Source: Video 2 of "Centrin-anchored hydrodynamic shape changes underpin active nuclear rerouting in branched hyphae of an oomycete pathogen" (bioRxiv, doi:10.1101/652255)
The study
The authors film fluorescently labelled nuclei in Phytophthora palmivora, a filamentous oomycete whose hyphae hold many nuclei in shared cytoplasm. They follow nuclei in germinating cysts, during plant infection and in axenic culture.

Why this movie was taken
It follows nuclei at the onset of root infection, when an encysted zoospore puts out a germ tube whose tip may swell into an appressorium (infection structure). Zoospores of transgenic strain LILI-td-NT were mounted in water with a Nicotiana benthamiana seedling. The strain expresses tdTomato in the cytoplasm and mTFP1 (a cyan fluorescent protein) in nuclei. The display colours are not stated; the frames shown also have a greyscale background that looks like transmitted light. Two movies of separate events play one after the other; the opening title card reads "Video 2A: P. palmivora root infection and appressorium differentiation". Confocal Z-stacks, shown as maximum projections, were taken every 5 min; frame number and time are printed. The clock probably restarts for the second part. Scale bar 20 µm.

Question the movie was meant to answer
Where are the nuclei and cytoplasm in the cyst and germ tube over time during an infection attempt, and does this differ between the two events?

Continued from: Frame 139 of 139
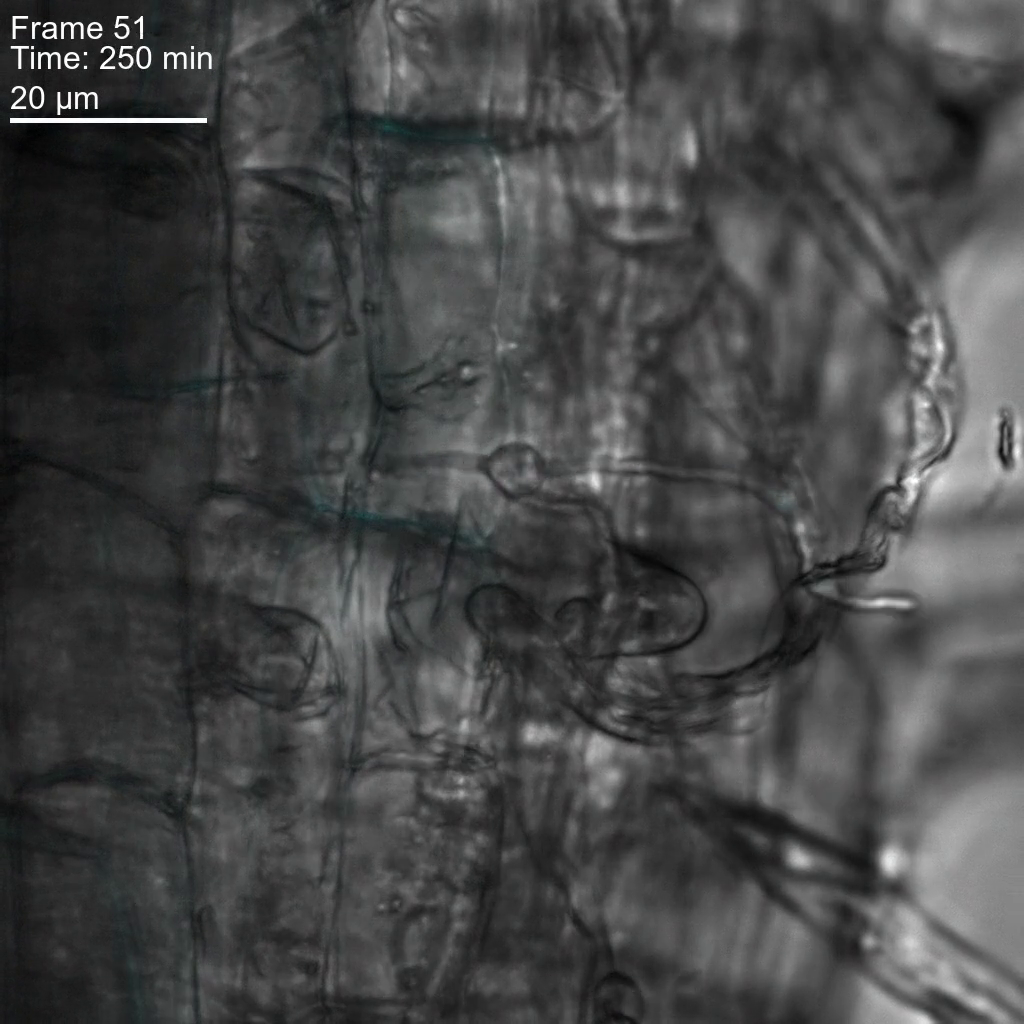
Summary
A *P. palmivora* cyst invades by tip growth, so its nuclei and cytoplasm must pass through a narrow germ tube to supply the front. In the first event (movie frames 31-44), the nucleus was already a stretched strand in the tube. It entered the swelling tip and became two compact bodies, probably by division, while the cyst lost its tdTomato and the swelling stayed filled.

In the second event, the first tube grew to about 23 µm by 65 min with its nucleus still in the cyst. The nucleus then probably divided: from 85 min one daughter ran down the tube at about 0.6 µm/min and parked about 19 µm from its sister, which stayed in the cyst. The tube tip reached a junction between root cells at about 80 min, where a small rounded body, perhaps a swollen tip, appeared. A second tube emerged on the opposite side by about 160 min. The cyst daughter slipped into it between 190 and 195 min, while the first-tube daughter faded from view. From 225 min a nucleus was again in the cyst, most likely that daughter withdrawn. The second tube grew at about 0.5 µm/min, turned near the root edge and emerged into water by 240 min, with the leading nucleus about 20 µm behind its tip at 250 min.

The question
The movie answers this for nuclei and only partly for cytoplasm. In the successful event, the nucleus left first and cytoplasm followed, with two nuclei and the cytoplasm collecting in the swelling while the cyst emptied (frames 31-44). In the failed event, nuclei were split between cyst and tube: one daughter entered the first tube but stopped well short of its tip (frames 98-111), the other left later by a second tube (frames 124-139), and a nucleus reappeared in the cyst behind it (frames 133-138). The clear difference is that both nuclei committed to one front in success, but stayed spread across the germling in failure. Cytoplasm can be compared only loosely, because tdTomato was not evident in the second event. One cell per outcome cannot show that nuclear position causes success, and the return of the first-tube nucleus is inferred from before and after.

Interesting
1. In the failed event the nucleus divides and one daughter stays in the cyst, from which a second tube then forms. Keeping a daughter back may preserve a second attempt. I am confident of the sequence, but not of the purpose. The same split occurs in a cyst germinating without infection in the study's Movie 1, so it is probably the default and not a response to failure. Scoring many cysts, or laser-ablating the first tube before and after nuclear exit, would test whether retention predicts a new tube.

2. The two daughters seem coordinated: about 19 µm apart while one is parked in the first tube, and about 26 µm apart when one leads in the second tube and the other is back in the cyst. They may be spaced by microtubules, or simply carried by one stream of cytoplasm as growth switches ends. My confidence is moderate, because the return was not seen and the signal is dim. Refocused imaging with a bright nuclear marker, plus mild microtubule or actin inhibitors, could separate these.

3. The leading nucleus falls further behind the second tip, from about 13 to 20 µm. Tip growth may not need a nearby nucleus, or the bend may obstruct it. My confidence is moderate, as focus shifts. Straight and bent microchannels would test this.

